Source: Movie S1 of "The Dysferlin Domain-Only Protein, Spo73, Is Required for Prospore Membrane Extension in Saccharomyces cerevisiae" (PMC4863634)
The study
The authors film living diploid budding yeast during sporulation, when new membranes called prospore membranes form inside the mother cell, and compare wild-type cells with deletion mutants to test which genes take part in forming these membranes.

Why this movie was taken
It is the wild-type reference for time-lapse films of mutant cells. The strain is AN120, a diploid of the fast-sporulating SK1 background, with no sporulation gene deleted. It expresses GFP-Spo20(51-91), a GFP-tagged lipid-binding domain used as the prospore membrane marker; this is the only channel, shown in greyscale. Cells had been sporulating for 6.5 h before filming, at 28 °C. Single panel; each frame is a projection of a 12-image z-stack, one every 2 min, played at 5 frames/s. The printed number is minutes from the start of observation (0 to 96). No scale bar is visible in the frames shown.

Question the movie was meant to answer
How do the number, size, shape and position of the marked membranes change over time in a wild-type cell, if at all?

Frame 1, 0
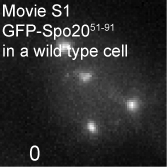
This diploid yeast cell is at the start of building spores inside itself, with its prospore membranes still compact patches. From other work, the two spindles of meiosis II have four spindle pole bodies embedded in the intact nuclear envelope. Their cytoplasmic faces are remodelled into platforms where secretory vesicles dock and fuse, using the SNARE Spo20 instead of the mitotic Sec9. Each resulting sheet, a flattened double membrane with a protein coat at its rim, extends around a nuclear lobe and some cytoplasm, then closes at the end of meiosis II, giving a haploid prospore. The probe is the lipid-binding stretch of Spo20, which favours acidic lipids, notably phosphatidic acid, so it reports membrane but not nuclei, spindles or the rim coat.

Here the marker sits in four separate foci, one partly under the title, matching one membrane per pole. None shows a resolved hollow outline, so they are probably small caps or vesicle clusters; the dimmer, broader one may be tilted or slightly further along. A faint haze between them is probably unbound probe in the mother cytoplasm. The film tests whether all four grow together and how their shape and position change, the standard for judging the mutants.

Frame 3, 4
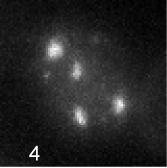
All four prospore membranes are growing within these four minutes, most likely because secretory vesicles keep fusing at each pole faster than the sheets can reach a resolvable curve. The membrane beside the mother cell's lower edge has gone from a compact spot to a short bar, and its neighbour and the inner one have also lengthened. The fourth, now free of the title, is the broadest and rounder. A small cap gives a bar when seen edge-on and a disc when seen face-on, so orientation probably explains some of these differences. The inner membrane's change from a broad patch to a narrow bar favours tilt over a head start in growth.

The number stays at four, with no fusion or loss. All four shift the same way, probably because the whole cell drifts, but some spacings also shorten, which could be the spindles turning or the cell rolling in projection. Dim specks nearby may be vesicles not yet incorporated.

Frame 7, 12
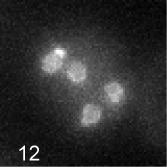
All four prospore membranes are expanding from small caps into rounded cups or sacs, so membrane is now being added fast enough to give each one a resolvable size. Each has become a broad, rounded profile by clock 12. The inner one opened out first, by about clock 8, and the others followed within minutes, so the four grow nearly in step. Their signal is dimmer and more even, with hints of a brighter rim, as expected if the probe is spread over a thin curved sheet instead of a compact patch. The projection cannot show whether each still has an open mouth.

The outermost membrane keeps a bright spot on one side from clock 8. This is perhaps docked vesicles or a fold seen edge-on.

The lower membrane's bar became a compact spot before broadening, so its lengthening at clock 4 was probably partly tilt. The group has also drawn closer together, through either spindle movement or cell rolling.

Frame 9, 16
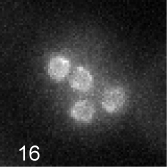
The four prospore membranes keep expanding as rounded cups or sacs, each about a fifth wider across than at clock 12, and they stay close in size. Growth this even probably means that secretory vesicles reach all four poles at similar rates. The signal is grainy across each profile with patchy brighter edges, as a thin curved sheet collapsed by the projection would look, so closure still cannot be judged.

The outermost membrane's bright spot, which stuck out at clock 12, has shrunk to a short streak inside its rounded outline. Docked vesicles being absorbed would do this, but so would a fold or an overlapping edge turning in view.

The group is also tightening: the lower membrane moves toward the inner one while the other three shift the opposite way, closing that gap by about a third. Drift of the whole cell cannot explain this. Cell rolling still could, as could movement of the nuclear lobes that the membranes are presumably enclosing.

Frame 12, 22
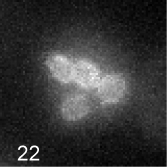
The four prospore membranes are still growing and are starting to lengthen into pouches, probably extending from the spindle poles around the nuclear lobes. The outermost and inner profiles are now clearly oval, and the other two are broader than at clock 16. In other films of wild-type yeast, small round prospore membranes become tubes before closing and rounding up, and this looks like the start of that phase.

The lower membrane showed it best at clock 20: two nearly parallel edges fading toward the inner membrane, like a cup seen side-on, perhaps with its mouth there. By clock 22 it was shorter again, so tilt contributes.

The outermost and inner membranes touched or overlapped by clock 18, and the neighbour joined them mostly after clock 20. Growth in a confined cytoplasm and turning spindles or cell rolling could both do this. Their outlines remain distinct, so there is no sign of fusion. The lower membrane is dimmer, perhaps because it is more thinly spread or deeper, and has not drawn closer, so the earlier tightening was not a steady convergence.

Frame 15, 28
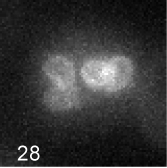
The four prospore membranes are still enlarging modestly, but the main change is their arrangement: a row of three plus one has become two overlapping pairs. The outermost membrane came away from the inner one by clock 26, showing that their contact was not fusion. By clock 28, after the fastest shift of the interval, it overlaps the lower membrane instead.

The inner membrane and its neighbour increasingly overlap, and their shared zone is brightest, as expected when the signal of two sheets at different depths adds up in projection. The streak where the outermost and lower membranes meet probably has the same cause, so neither needs extra vesicle delivery.

Cell rolling could explain this regrouping, as could movement of the nuclear lobes or spindles; the pairs need not share a spindle. The profiles are now broad ovals, not longer tubes, so my clock 22 reading of early tube formation is weakened. The inner membrane's outline looks nearly complete, but closure remains unresolved.

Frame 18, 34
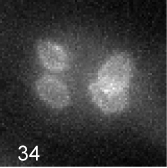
The four prospore membranes spread apart while at least some keep growing. The lower membrane is about a tenth wider than at clock 28, whereas the outermost hardly changes, perhaps because tilt hides its lengthening. Vesicle fusion has therefore probably not stopped. The outermost and lower membranes lose their overlap by clock 30, have a gap by 32, and are discrete ovals by 34, so they never fused. Their outlines look complete in projection, which does not prove that the mouths have closed.

The inner membrane and its neighbour nearly eclipse each other, then swing from side by side to end to end, still overlapping. The brightest zone stays with the overlap, supporting added signal from two depths.

The centres of the two pairs move apart by about a quarter, mainly after clock 30. Anaphase II spindle elongation, carrying nuclear lobes apart, is a good candidate: in the companion wild-type film with labelled chromatin, the membranes move apart as the chromatin stretches and divides between them. Chromatin is not marked here, and cell rolling could contribute; it better explains the swing.

The streak I blamed on overlap at clock 28 is still on the outermost membrane's edge at clock 30 after the two part, so it was probably partly that membrane seen edge-on.

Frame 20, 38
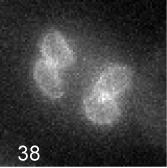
The four prospore membranes have changed arrangement more than size, so they are still distinct sacs, with no clear sign of the rounding that follows closure in other wild-type films. One pair shifts up as the other shifts down, turning the set by about 20 degrees with little change in the distance between pairs. Rolling of the cell fits this better than continued spindle elongation. The outermost and lower membranes overlap again by clock 38, so the parting I described at clock 34 was not lasting separation.

The lower membrane gave its clearest hollow view at clock 36, a narrow profile with two nearly parallel edges, a dim interior and a rounded end, then broadened again. It is probably flattened in cross-section, since a round tube would keep its width while turning.

The inner membrane and its neighbour lie more end to end, and their bright zone shrinks with the overlap, as summed signal should. Mouth closure remains unresolved.

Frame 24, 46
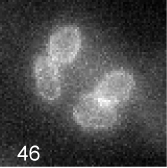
The prospore membranes are smoother ovals and probably still enlarging, so membrane addition seems to continue. Traced as ovals, the four profiles cover on average about a fifth more area than at clock 38. The gain looks largest in the inner membrane's pair, where overlap makes it least certain; the outermost and lower membranes gain less. From other work, rounding up correlates with closure (PMC10890087), but these remain ovals of changing outline, with no lasting move toward circles.

The upper membrane of the outermost and lower pair has a sharp corner at clocks 38 and 40, and at 40 a nearly straight end, as an open mouth seen side-on might look. By clock 44 that end is convex, and it stays so at 46. The sac turning its mouth out of view could do this without closing, and the marker does not report the rim coat.

This pair also slides apart, and its bright shared zone fades as the overlap shrinks. The inner membrane and its neighbour still overlap brightly, while the lower of the two narrows to a slanted oval at clock 44 and broadens again by 46. That reversal suggests a flattened sac turning. The two pairs move differently, so whole-cell rolling alone no longer explains the motion; individual sacs probably shift too.

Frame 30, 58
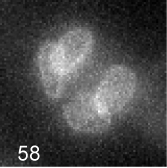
The prospore membranes are lengthening, so membrane addition has probably not finished. The clearest case is the lower membrane of the outermost and lower pair, whose profile lengthens by about a quarter, mostly after clock 50, and narrows to a blunt point at its free end from about clock 52. That end could be a narrowing mouth or a flattened sac seen obliquely. The upper membrane of the other pair also lengthens modestly. Because the gain persists across frames, turning alone is a weaker explanation.

The upper membrane of the first pair looks short at clock 54, then about a fifth longer by 56 as it slides across its partner, and stays long at 58. The jump itself is too quick for growth and fits tilting, which may have hidden an earlier lengthening. Their broad shared zone brightens with the overlap, while separate outlines argue against fusion. The lower ends of the two pairs also draw closer, perhaps as longer sacs repack within the mother cell. All four persist, but closure remains unresolved.

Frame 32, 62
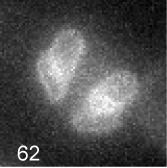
The four prospore membranes are mainly repacking, with each pair sliding into deeper overlap and no clear further growth. In the inner membrane's pair, the shared zone expands from a narrow strip to a broad bright patch, with an early widening by clock 60 and the strongest brightening by 62. The two profiles shift across each other, so summed signal from two depths explains this better than a burst of vesicle delivery, although the whole image also looks slightly brighter.

The other pair changes mostly after clock 60: its upper membrane swings to a steeper angle and slides over its partner, making the two look almost like one diamond-shaped sac. Their separate outlines just before argue that this is overlap, not fusion. Both pairs tightening together could reflect cell rolling, or crowding of large, flexible sacs.

The lower membrane's tip is blunter at clock 60 and pointed again by 62, so the taper I linked to a possible narrowing mouth depends partly on viewing angle. Closure stays unresolved.

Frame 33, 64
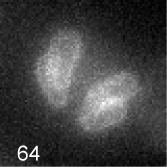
The prospore membranes are still shifting against one another, and the deep overlap of clock 62 has already partly reversed. In the inner membrane's pair, the broad bright patch shrinks within two minutes to a slanted streak along the seam, while the two sacs now look like elongated profiles lying nearly side by side. Membrane delivered by vesicles should not vanish that fast, so this strengthens the summed-signal explanation. The streak is probably a narrow remaining overlap, perhaps with adjoining walls seen edge-on. The whole image is also slightly dimmer, which accounts for some of the fading.

In the other pair, the lower end reaches a little further down and is rounder, while the upper end stays at about the same level. The sacs probably slid or tilted, since one two-minute step cannot establish growth. The tightening I described at clock 62 was therefore brief, which weakens progressive crowding as its cause. The blunt tip again depends on view, so closure remains unresolved.

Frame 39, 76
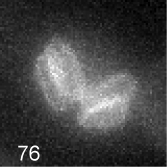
The four prospore membranes settle into a steadier arrangement after one more shift, with the two sacs of each pair lying lengthwise against each other. In the outermost and lower membranes' pair, the upper sac swings to the opposite slant mostly by clock 66, and a bright seam sharpens between the two by 68, then begins to broaden at 76. The inner membrane's pair briefly regains a broad bright overlap around its streak at clock 66, then keeps a narrow seam from 68. Seams lasting many minutes are better explained by broad neighbouring walls pressed close and seen edge-on than by a brief overlap alone, though a narrow overlap may add signal. A companion wild-type film shows such a seam between two sacs for more than an hour, so close packing of paired sacs is not peculiar to this cell.

The upper sac of the first pair then reaches toward the other pair, nearly touching it around clock 68 and staying in contact or overlap from 72. Its profile looks longer, but turning could contribute, and the other sacs show no clear enlargement, so growth may be ending. The junction stays dimmer than the seams and the outlines remain traceable, giving no evidence of fusion. Crowding of large sacs in the mother cell now seems more likely, while closure remains unresolved.

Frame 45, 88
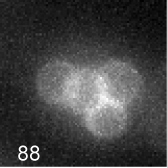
The prospore membranes have rounded up, the clearest sign so far of closure. Between clocks 86 and 88 the long oval sacs become four rounded, mostly near-circular profiles, still distinct. The sharp-seamed pair seems to start earlier: its lower sac grows deeper and blunter from about clock 82, and both look shorter and rounder by 86. In the other pair the seam fades between clocks 76 and 86 into a broad, even overlap, as the two sacs slide or turn across each other inside an outline that stays elongated. They then open into two round, partly overlapping sacs within two minutes.

Tilt could make one long sac look circular, but hardly all four together. The speed also favours reshaping over growth. In the companion wild-type film, two elongated sacs pressed along a seam also become round within about four minutes, long after the chromatin has separated. From other work, rounding correlates with closure at the end of meiosis II, which involves removal of the rim coat (PMC10890087); that probably happened here, although this marker shows neither mouth nor coat.

The bright three-armed zone is probably overlap plus walls pressed together, now rearranged by the rounding. My clock 28 doubt about tube formation was premature: an elongated phase did precede rounding.

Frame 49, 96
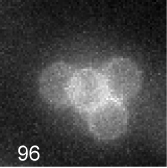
The four prospore membranes hold the rounded shape they reached by clock 88, so rounding was a lasting change of state rather than a passing view. The sac nearest the upper right is still slightly broad at 88 and becomes compact and circular by 90. After that, all four keep nearly circular, similar-sized profiles despite small shifts, whereas the earlier flattened or elongated sacs changed outline whenever they turned. This strengthens the case for closure, which would make each membrane a sealed prospore with its own inner and outer membranes, though the marker cannot prove the seal.

The central sac stays brightest where its three neighbours overlap it, as expected if it lies at a different depth in a compact tetrad. The thin bright line between two neighbours is probably closely apposed walls.

Through the film, four membranes grow roughly in step, lengthen, then round up without visible fusion or loss. From other work, spore wall is next laid down between the two membranes; this marker does not report it.

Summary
In sporulating yeast, secretory vesicles build a prospore membrane at each of the four meiosis II spindle pole bodies. From other work, each membrane engulfs a nuclear lobe and some cytoplasm, then rounds up and closes into a prospore (PMC10890087). This cell starts with four compact foci (clock 0), which expand nearly in step into small cups or sacs by 12 and broader ovals by 22. Between 22 and 28 they regroup from three plus one into two overlapping pairs, which spread apart by 34. The sacs keep enlarging as they turn and slide, and some clearly lengthen between 46 and 58; enlargement seems to level off after about 60. By about 64 to 76 the sacs of each pair lie lengthwise together. One pair shortens from about 82 while the other loses its seam, and all four become nearly circular between 86 and 90, staying so to 96 in a compact tetrad. Persistent rounding probably reflects closure and loss of the rim coat, neither of which the marker reports. No membrane visibly fuses or disappears.

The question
The movie answers the question clearly for number and broadly for shape and size, but only partly for position. The number stays at four (0, 22, 38, 96), although overlap blurs individual outlines around 62 to 64 and 84 to 86. Shape goes from foci (0) through rounded profiles (12), ovals (22, 38) and elongated sacs (64) to near circles (88 to 96). Projected area per sac rises roughly fourfold from 12 to about 60, then changes little on average; tilt and overlap make single steps uncertain. Position changes from dispersed foci to a cluster (22), two pairs (38, 64) and a tetrad (96). The projection cannot separate cell rolling from movement of individual sacs. One cell cannot show how variable wild type is, but a second wild-type film also shows elongated sacs that round abruptly. In the *spo73*Δ and *spo71*Δ films the sacs are already mostly round by about 14 to 30 minutes, without a comparable long elongated phase.

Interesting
1. The sacs round up almost together, although one pair seems to start minutes earlier. A shared meiotic-exit signal, perhaps Ama1-dependent loss of the rim protein Ssp1 (PMC10890087), could do this. Timing is well supported, cause is not. Test by imaging tagged Ssp1 with this marker in wild type and *ama1* mutants, and by bleaching cytosolic GFP to detect closure.

2. Rounding may enlarge the enclosed volume without much new membrane, since a sphere holds more than an elongated or flattened sac of equal surface area. Projected area stays similar on average through rounding, but this does not fix either surface or volume, because depth is lost. Confidence is low. Measure both from the unprojected stacks, with a vesicle marker to follow delivery.

3. The membranes regroup into pairs that persist for about an hour, then form a tetrad. In the companion wild-type film, one chromatin band stretches and divides toward two ends, and two membranes lie together at one end. Pairs may therefore be neighbouring poles of two side-by-side spindles, moved apart by anaphase II, with partners that do not share a spindle. Packing and rolling remain possible. The pairs are clear, but tracking through overlaps is less certain. Test with spindle pole, tubulin and histone markers plus a cell-surface reference.

